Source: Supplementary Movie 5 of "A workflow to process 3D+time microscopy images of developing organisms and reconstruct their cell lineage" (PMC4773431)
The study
The authors develop software that detects nuclei, tracks cells and builds cell lineages from time-lapse 3D images of zebrafish, ascidian and sea urchin embryos, plus a viewer (Mov-IT) to display and check the output.

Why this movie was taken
It displays the computer reconstruction of a whole ascidian embryo (Phallusia mammillata; probably specimen Pm1, though the caption does not say), from gastrulation to tailbud stage. The live embryo, with nuclei labelled by injected H2B-eGFP mRNA, was imaged by two-photon microscopy every 180 s. The frames show no raw fluorescence: each dot is a detected nucleus, and each line is its path over the next time steps. Colour gives cell velocity, from blue (0 µm/min) through gray to red (3 µm/min). Single panel, animal view, circum notochord side up. The printed clock runs from 5.05 to 8.30 hours post fertilization (hpf), about 3 min per frame. No scale bar.

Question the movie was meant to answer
Where are the nuclei in the whole embryo, and how, where and how fast do they move over this period?

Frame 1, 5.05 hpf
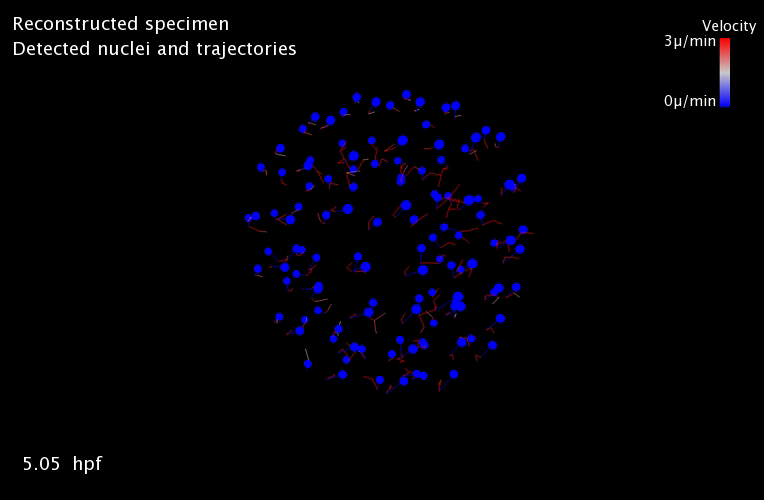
The system is a whole *Phallusia mammillata* embryo, an ascidian that builds a tadpole-like chordate larva from only a few hundred cells. In ascidians, lineages are nearly invariant: maternal determinants and contacts between neighbours set most fates early, so form comes from timed divisions and cell-shape changes more than long-range migration. Typically, vegetal endoderm constricts apically and then shortens to invaginate, ectoderm spreads over it, the neural plate rolls up, and notochord precursors intercalate to lengthen the tail. H2B-eGFP marks chromatin, so tracked nuclei stand in for cells; membranes, forces and fates are not shown. The movie asks where nuclei go, and how fast, as this programme runs.

At 5.05 hpf the embryo is still compact and rounded, with about 110 detected nuclei and no tail. That is close to the 112 cells at which gastrulation starts in another ascidian, *Ascidiella* (PMC8718802). From the animal side, the nearer nuclei are probably ectoderm, with deeper cells projected among them. In a companion movie of what appears to be the same embryo, notochord precursors form an arc toward the circumnotochord end, which is therefore anterior. Every nucleus reads zero velocity, most likely because the first time point has no earlier position for comparison, not because cells are still. Their upcoming paths reach the fast end of the scale but are short and kinked, with little shared direction. A few fork, suggesting imminent divisions, though some kinks may be detection jitter.

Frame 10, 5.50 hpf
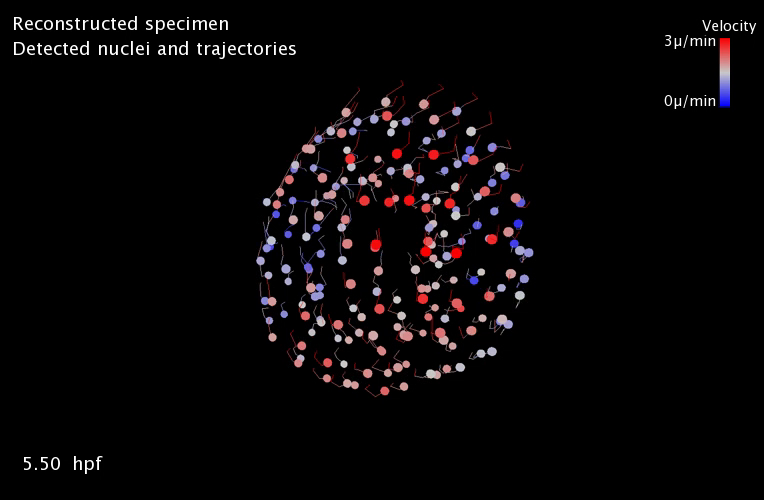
The embryo passes through one orderly round of division while staying round. Detected nuclei rise from about 110 to 170, mostly between 5.20 and 5.40 hpf and first in the half away from the circumnotochord side. The paper's raw-nuclei movie, apparently of this embryo, shows the cause: chromatin condenses and separates first at the far (posterior) end around 5.20, then across the animal ectoderm by 5.25–5.35, and nuclei round up again by about 5.40. Ectoderm therefore divides as a nearly synchronous sheet with a posterior lead. In ascidians, ectoderm and endomesoderm are known to divide in alternation (PMC5319837).

Most nuclei run near 3 µm/min at 5.15 hpf, which supports reading the initial zeros as an artefact. One flank then slows, and by 5.35 hpf the fastest nuclei gather at the far end, where cells are just leaving mitosis and the whole embryo has turned by about 5°. The printed speeds follow net movement over several recent time points better than the last step, so they lag and smooth such motion.

By 5.50 hpf neighbours along the flanks follow nearly parallel paths, and those at the circumnotochord end point outward. The outline has not lengthened, so whole-embryo drift is likelier than elongation.

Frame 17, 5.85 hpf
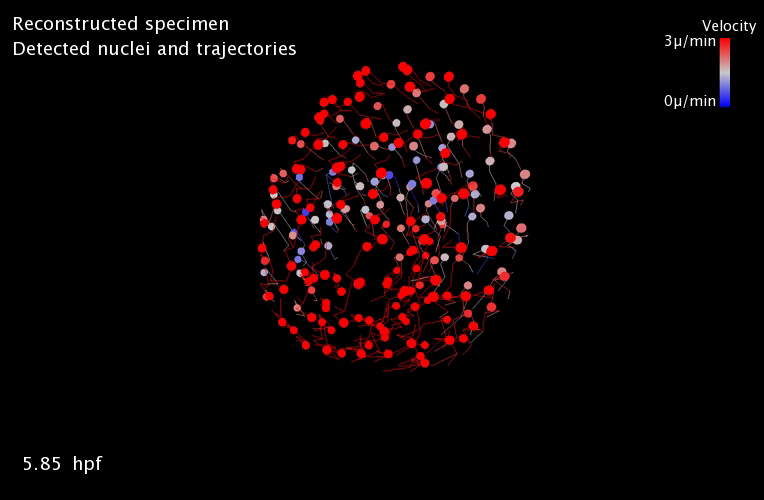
The embryo pauses between division rounds and moves largely as one body. Detected nuclei hold near 170–180, and the raw-nuclei movie shows round interphase nuclei throughout, so this motion is not driven by mitosis. From about 5.60 hpf nuclei run along parallel paths toward the circumnotochord end, and by 5.75 hpf the whole outline has drifted that way by about a tenth of its length without lengthening.

The body also tips. From 5.65 to 5.80 hpf large, near nuclei travel toward the circumnotochord end much faster than small, far ones. The slow middle band seen from 5.70 hpf consists mainly of those small, distant nuclei, as expected if a cohesive embryo pitches about an axis near its far, vegetal side. By 5.75 hpf upcoming paths at the opposite end sweep sideways along long, aligned arcs, and from 5.80 hpf the body begins turning in the plane of view, about 5° by 5.85 hpf.

The embryo may be rolling as its changing shape shifts its support. Gastrulation and early neurulation movements, such as ectoderm spreading over deeper cells, could add to this, but raw velocities cannot isolate them. At 5.85 hpf most nuclei still read fast, and no tail has formed.

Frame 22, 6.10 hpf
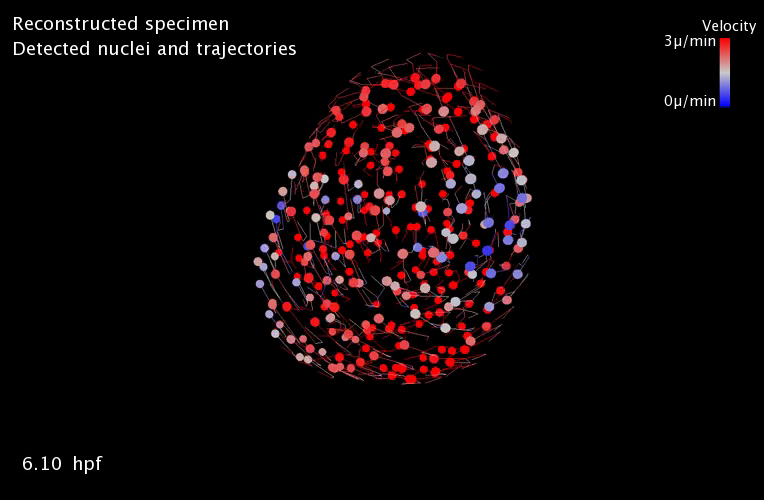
The embryo enters a second round of division while its body swings to one side. Detected nuclei rise from about 170 to 220, with the far half leading. In the raw-nuclei movie chromatin condenses at the far end by 5.90 hpf and separates there around 6.00, and the animal ectoderm follows toward the circumnotochord end by 6.05–6.10. The posterior lead of the first round is thus repeated.

Between 5.85 and 6.00 hpf the body turns by a further 10° or so in the plane of view, and tips again around 5.90–5.95. By 5.95 hpf most central nuclei read fast and the slow ones lie mainly on the two flanks. The turn then nearly stops until 6.10 hpf, although most nuclei still read fast because the speeds carry over earlier steps. From 6.00 hpf the upcoming paths around the margin line up in long arcs running the opposite way, so this is a swing that will reverse rather than steady rotation.

In *Ciona*, late neurulae rotate around the anterior–posterior axis, driven by ectodermal cilia (PMC5526266). This turn is earlier and about a different axis, so it probably has another cause, such as settling as shape changes. The circumnotochord end looks more tapered, which may be early reshaping or a changed viewing angle. There is still no tail.

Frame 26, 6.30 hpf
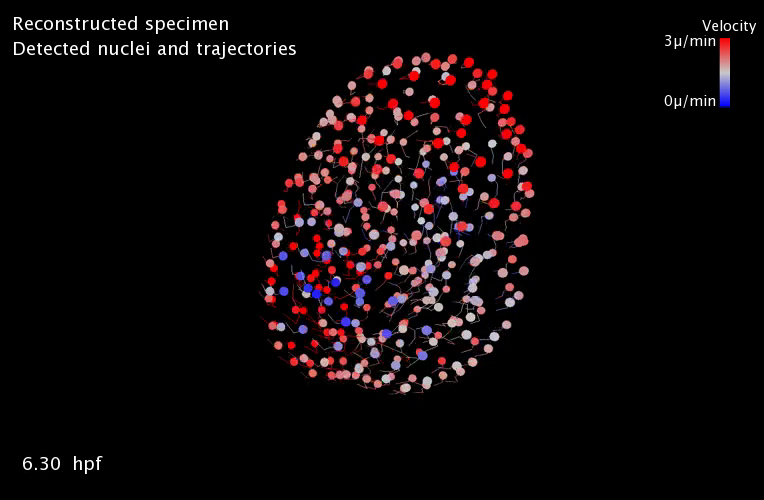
The embryo completes its second division round and rocks back, emerging longer. Detected nuclei rise from about 220 at 6.10 hpf to about 250 at 6.15 and then level off near 260. In the raw-nuclei movie the last ectodermal pairs separate around 6.15 and most surface nuclei are back in interphase by 6.20–6.25.

Between 6.10 and 6.15 hpf the body swings by more than 10°, opposite to its previous turn, and by about 7° the other way again at 6.20–6.25. This is rocking, not sustained rotation. The slow zone across the half away from the circumnotochord side at 6.15 is misleading: those nuclei have just made their largest frame-to-frame swing. They read slow because the printed speed reflects net movement over several time points, and out-and-back motion cancels.

By 6.25 hpf most nuclei again read fast, and by 6.30 many drop to intermediate speeds. Near one flank, large slow nuclei overlie smaller, more distant fast ones, as a residual roll about an axis near the animal surface would produce.

The outline gains about a tenth in length, mostly from 6.10 to 6.20 hpf, and keeps it through the reverse turn. Some real elongation is therefore plausible, although the end of an earlier tilt could contribute. No distinct tail has formed.

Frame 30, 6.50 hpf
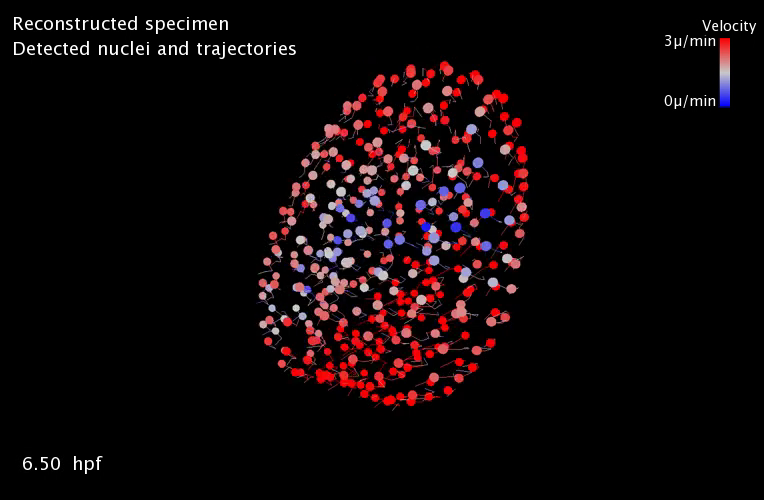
The embryo keeps rocking between division rounds: whole-body motion slackens, then picks up again. Detected nuclei rise only slightly, and the raw-nuclei movie shows a few condensed nuclei, probably internal, but no new wave in the surface ectoderm.

At 6.35 hpf one flank is fast and the other slow. The slow zone then spreads inward, and by 6.45 hpf it spans most of the middle and the half away from the circumnotochord side. From 6.40 to 6.50 hpf the body turns by about 6° and shifts toward its far end, and by 6.50 most nuclei are fast again, especially at that end.

In the far half, speed rises with distance from the viewer: the largest, nearest nuclei run near 1–2 µm/min and the smallest, farthest ones near 2.8. This grading is what a body rolling or tipping about an axis close to its animal surface would give, with the opposite, vegetal face moving most. In ascidians that face carries the neural plate, so neurulation there could add to it, but raw velocities cannot separate the two.

Length hardly changes and no tail has formed, so continued axial elongation is not evident in this interval.

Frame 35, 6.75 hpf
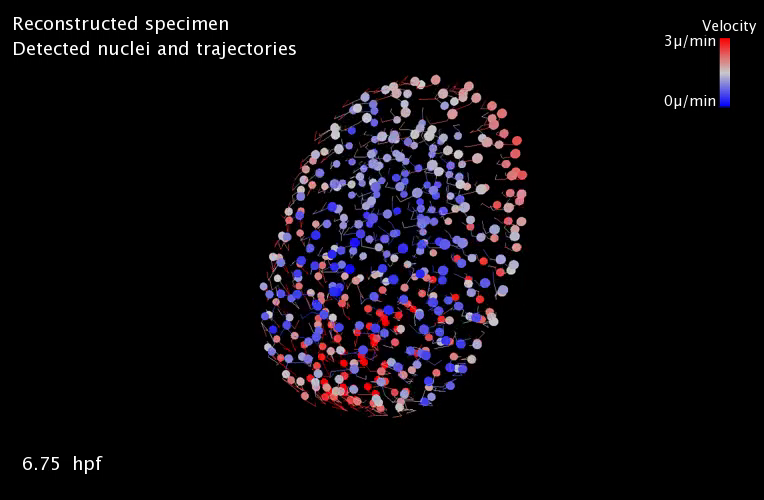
The embryo's whole-body motion drops, exposing a more persistent regional difference, as a third round of division begins at its far end. By 6.60 hpf most nuclei through the middle and toward the circumnotochord end fall to low or intermediate speeds, and they stay there to 6.75. Two groups read faster: nuclei along one flank near the circumnotochord end, and the smallest, most distant nuclei in the opposite half, beneath large, near nuclei that barely move.

That distant group was already fast at 6.45 hpf and holds its place, though it thins by 6.75. Its shifts across the view are small, go the same way on both sides of the midline, and reverse between time points. They show neither a steady stream nor the two sides converging as in neural tube closure. The far face tipping in depth is therefore likelier than internal cells sliding under epidermis, although position errors in deep nuclei could also raise their speed.

In the raw-nuclei movie condensed chromatin appears around the far end from 6.65–6.70 hpf, before any increase in detected nuclei. The posterior ectoderm again leads.

The outline drifts slightly away from the circumnotochord end without lengthening, and no tail has formed. Upcoming paths around the margin are fast again at 6.75 hpf, so this lull may be brief.

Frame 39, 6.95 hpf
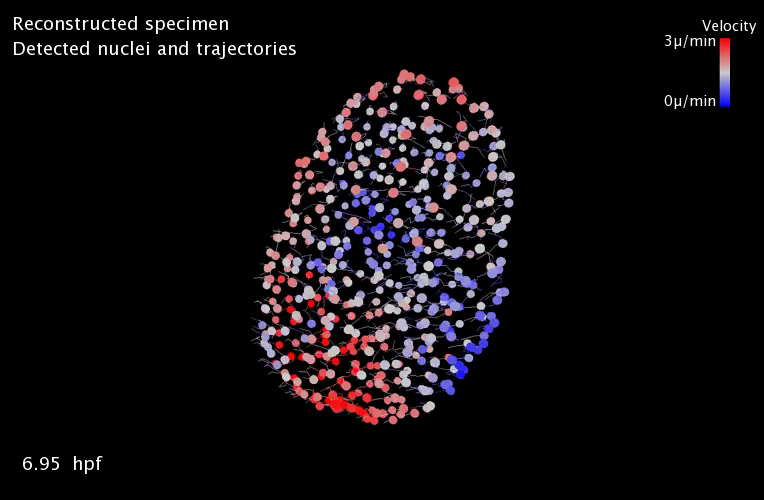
The embryo sends its third division round through the future tail half while swinging as a body again. Detected nuclei rise from about 280 to 310, mainly in the half away from the circumnotochord end. The raw-nuclei movie shows condensed and separating chromatin across the far third by 6.75–6.80 hpf, reaching mid-body by 6.90 as the first nuclei round up. By 6.90–6.95 some nuclei near the circumnotochord end are also condensing. Division thus sweeps forward from the posterior for a third time.

The swing peaks at 6.80–6.85 hpf. Near nuclei at the circumnotochord end move toward one flank while far nuclei in the opposite half move the other way, so the body both turns, by about 3°, and rolls. By 6.95 hpf these speeds have eased.

The smallest, most distant nuclei of the far half remain fast, now concentrated toward one flank beneath larger, slower ones. Speed still rises with depth, so the far side of a rocking body explains this more simply than an internal stream beneath epidermis, although sliding is not excluded.

The embryo is a few percent longer and slightly narrower, most clearly at mid-body and in the far half. This could be early convergence and extension, though a turned body would look similar. There is no distinct tail.

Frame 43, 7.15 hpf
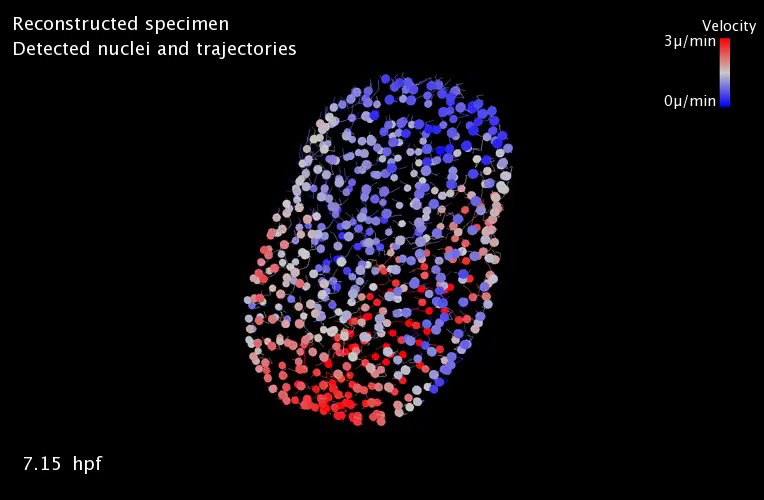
The embryo's third division round reaches the circumnotochord half, the future trunk, while the far half keeps moving. Detected nuclei rise from about 310 to 350. In the raw-nuclei movie chromatin is condensed across the circumnotochord half at 7.00 hpf, separates at 7.05–7.10 and is rounding up at 7.15, while the far half is already back in interphase. In the fate-coded reconstruction, the probable trunk epidermis adds about a third more detected nuclei over the same minutes.

Shallow indentations appear on both flanks at mid-length from 7.00 hpf. They lie where dividing trunk ectoderm meets ectoderm that has already divided, so mitotic cell-shape change may cause them; a turned body is less likely because both sides show them.

Reported motion drops at 7.00 hpf, and from 7.10 hpf a broader fast zone builds from the far end obliquely into one flank. Within it, small, distant nuclei near 3 µm/min lie among larger ones, some barely moving. The far half probably tips or rolls, with the circumnotochord end reading almost still.

Inside, the notochord begins to converge: in the companion clone movie its tracked cells still form a broad, many-celled plate, but its width falls by roughly a fifth. Body length hardly changes and no distinct tail has formed.

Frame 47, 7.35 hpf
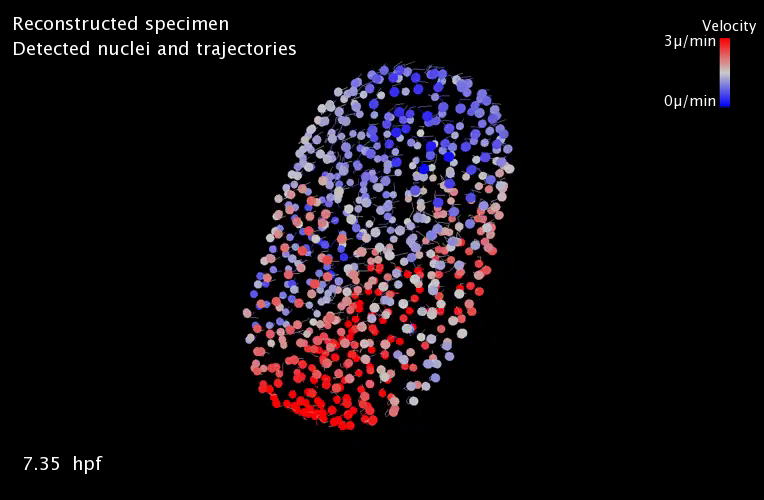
The embryo stops its surface division round and starts to lengthen. Detected nuclei level off near 360–370, and the raw-nuclei movie shows interphase nuclei almost everywhere. From 7.20 hpf the outline grows steadily, by about 5% to 7.35, and narrows by a few percent. The tracked notochord cells of the companion movie draw closer to the midline over the same minutes, so this is probably early convergence and extension rather than a changed tilt.

The flank indentations smooth out by 7.30 hpf as the circumnotochord half leaves mitosis, which fits a transient effect of division rather than early bending.

Reported speeds ease at 7.25 hpf, then rebuild in the far half, and by 7.35 hpf nuclei at one corner of the far end reach the top of the scale while the circumnotochord end reads slow. From 7.30 to 7.35 hpf, however, near nuclei at both ends shift together toward one flank while far ones hardly move. The body therefore rolls about its long axis, even though the time-averaged speeds barely register it at the circumnotochord end. In *Ciona*, late neurulae rotate about this axis, driven by ectodermal cilia (PMC5526266); whether cilia act here is unknown. No distinct tail has formed.

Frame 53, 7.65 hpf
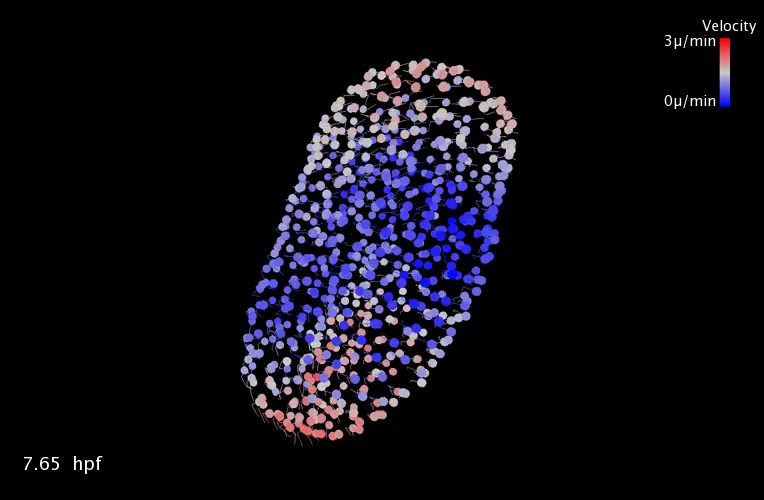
The embryo lengthens steadily while its reported speeds fall. The outline grows by about 8% and narrows by about 6% between 7.35 and 7.65 hpf, evenly through this interval rather than only during bursts of motion, and detected nuclei stay near 370, so added cells do not explain it. In the companion clone movie the tracked notochord cells narrow from a broad plate to a few columns as their field lengthens. Mediolateral intercalation of notochord is therefore under way and probably drives much of the extension.

The far end stays fast to 7.40 hpf, slows sharply at 7.45, and by 7.55 hpf most nuclei run at low or intermediate speeds. The calm is partly in the averaging, because near nuclei of the circumnotochord half still roll back toward the other flank at 7.45–7.50. From 7.60 hpf a slow zone spans mid-body while both ends speed up. Between 7.60 and 7.65 the body pivots by about 3°: near trunk nuclei shift one way and the far half shifts the other, which also steepens its lean. Far trunk nuclei hardly move, so a twist or roll of the trunk accompanies the pivot.

Small, distant nuclei in the far half again outrun many larger neighbours at 7.65 hpf. No distinct tail has formed.

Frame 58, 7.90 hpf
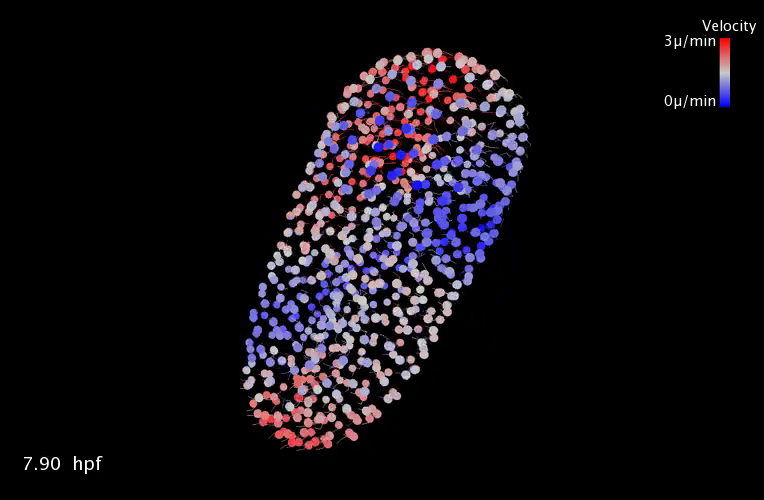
The embryo keeps elongating and its two halves begin to differ in width. The body lengthens by about 6% from 7.65 to 7.90 hpf. Mid-body and the far half narrow by roughly 8%, while the circumnotochord end keeps its width, so the future tail thins and the future trunk does not. In the companion clone movie the notochord cells continue to draw into fewer columns, which makes convergence and extension the main explanation for this shape change.

After a brief lull at 7.70 hpf, nuclei speed up progressively from a slow mid-body toward the circumnotochord tip through 7.80, with paths largely along the body axis, as extension would produce.

From 7.85 hpf small, distant nuclei in the circumnotochord half accelerate along transverse paths, approaching 3 µm/min by 7.90 beneath larger, nearly still ones. At that speed a cell covers roughly its own width in one time step, probably too fast for intercalation alone. Nuclei on both sides of the midline shift the same way, which argues against the two sides of a closing neural tube converging. A roll or twist about an axis near the animal surface is more likely, with some sliding between layers possible. The far end also stays fast. No distinct tail has formed.

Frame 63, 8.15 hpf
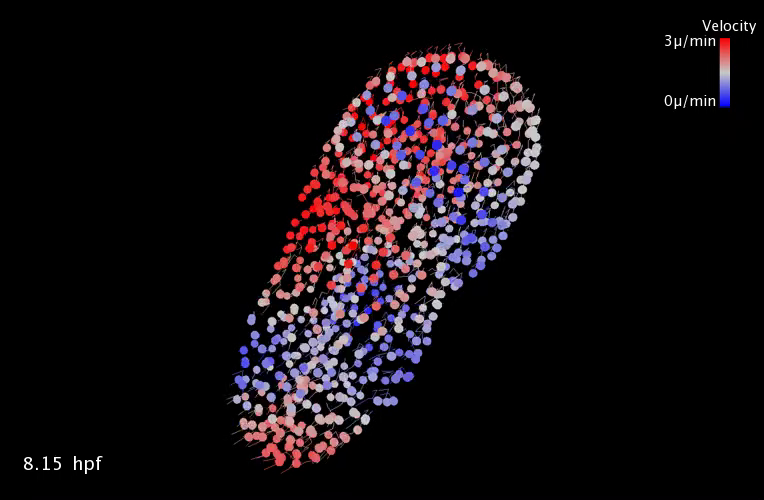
The embryo begins to look like a tailbud, as its body separates into a broader trunk half at the circumnotochord end and a narrower far half, the forming tail. The fate-coded reconstruction supports this: the waist falls close to the boundary between the probable trunk and tail epidermis. An indentation appears at mid-length on one flank around 8.00–8.05 hpf and deepens steadily to 8.15, while the other flank changes little. In *Ciona*, an hourglass-like waist at this boundary has been attributed to differently oriented epidermal divisions (PMC8718802). Here no wave of division accompanies its first appearance, only scattered condensed nuclei near the tail tip from about 7.95 and along the tail by 8.10 in the raw-nuclei movie.

The body also lengthens by about 6%. The tail thins while the trunk keeps its width, and the tracked notochord approaches one or two columns in the companion clone movie, so convergence and extension continue.

The fast transverse motion of distant trunk nuclei extends by 8.05 hpf along the flank opposite the notch, while large, near nuclei and the notched flank stay slower. The trunk is therefore probably rolling or twisting relative to the quieter tail. From 8.10 hpf its upcoming paths turn more lengthwise. At 8.15 the tail tip speeds up again, with paths pointing outward, as elongation would predict.

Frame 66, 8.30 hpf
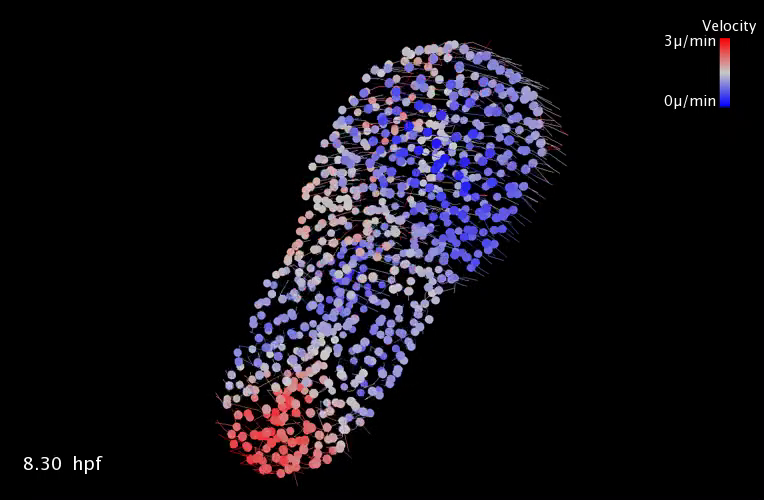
The embryo now reads as an early tailbud, and its tail enters another round of division as it thins and extends. In the raw-nuclei movie condensed and separating chromatin spreads along the tail flanks from 8.20 hpf and is widespread just behind the waist at 8.30, while the trunk epidermis stays largely in interphase.

The body lengthens by about another 5%. The notch on the first flank stays deep and the opposite flank indents to match by 8.25, so this is a two-sided constriction between trunk and tail, not a turned body or a simple bend.

Trunk nuclei slow progressively, most falling to low speeds by 8.30 hpf, as the earlier rolling or twisting fades. Speed rises from a slow mid-body to a fast tail tip, as expected if convergence and extension push the tip outward. The dense midline row of nuclei that outruns the flanks near the tip lies in the axial tissue; in the companion clone movie the tracked notochord is now drawn into nearly single file, which supports intercalation as a driver. Some tip paths point sideways, however, so bending or swinging probably adds to this.

The lengthwise turn I noted at 8.10 hpf was brief: from 8.25 hpf, long parallel trunk paths point toward the notched flank, indicating another shared swing or roll ahead.

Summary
Ascidian embryos build a tadpole body from few cells, through largely invariant divisions, cell-shape change and rearrangement. Here about 110 detected nuclei at 5.05 hpf, close to the 112-cell initial gastrula, become about 170 by 5.50, 260 by 6.30, 350 by 7.15 and over 400 by the end. The rises are steps. The paper's raw-nuclei movie, apparently of the same embryo, shows three mitotic rounds sweeping the surface from the posterior end forward (about 5.15–5.40, 5.90–6.20 and 6.65–7.15 hpf), and a fourth starting in the tail after 8.10. Between them the embryo drifts, tips, rolls and rocks by up to about 15°, which dominates the speeds until about 7.2 hpf. A first lengthening at 6.10–6.20 may be partly tilt. From about 7.2 hpf the body then lengthens steadily, by about a third, and narrows at mid-body, while tracked notochord cells in a companion movie intercalate from a broad plate to nearly single file. A waist appears at 8.00–8.05, first on one flank, and is two-sided by 8.25. By 8.30 hpf the embryo is an early tailbud, about 1.6 times its starting projected length, with a quiet trunk and a fast tail tip.

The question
The movie answers partly. It clearly shows detected nuclei throughout the embryo, first in a rounded body (5.05), then an oval (6.95), a longer capsule (7.65) and a trunk with tail (8.30). Depth is ambiguous in this single projection, and overlap makes the counts minimum values.

Speeds span the 0–3 µm/min scale and may exceed it; the zeros at 5.05 are probably an artefact. Nuclei read fast almost everywhere at 6.10, fast toward one far flank at 6.95, slow in mid-body at 7.65, and fastest at the tail tip at 8.30. These speeds follow net movement over roughly the previous 15–20 minutes better than the last step, so they lag, and rocking can read as slow. They do not separate morphogenesis from drift, rolling or pivoting.

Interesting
1. The body rocks rather than rotating steadily: it turns 10–15° one way by 6.00 hpf and swings most of the way back by 6.15. In *Ciona*, late neurulae rotate about the long axis, driven by ectodermal cilia (PMC5526266); the early turns here are about a different axis, though later rolls are not. I am fairly confident in the motion, but not in its cause. Rigid registration, cilia imaging, ciliary inhibition and embedding would test it.

2. Small, distant nuclei repeatedly outrun large, near ones, in the far half (6.45–7.35) and later in the trunk (7.90–8.15). Both sides of the midline shift together and reverse, so a rolling or tipping body is likelier than internal tissue sliding or the neural tube closing. Confidence is moderate, because motion in depth is not visible. Registered tracks sorted by depth and lineage, with membrane labelling, would decide.

3. The trunk–tail waist forms on one flank before the other. Ventral notochord actomyosin bends the *Ciona* tail (PMC10054466), but a waist that soon becomes two-sided fits the hourglass constriction at the trunk–tail boundary better, attributed in *Ciona* to oriented epidermal divisions (PMC8718802). Here it begins before the tail epidermis is widely in mitosis. Confidence is moderate in the order, low in the cause. Membrane imaging, division-orientation mapping and blocking mitosis would test it.

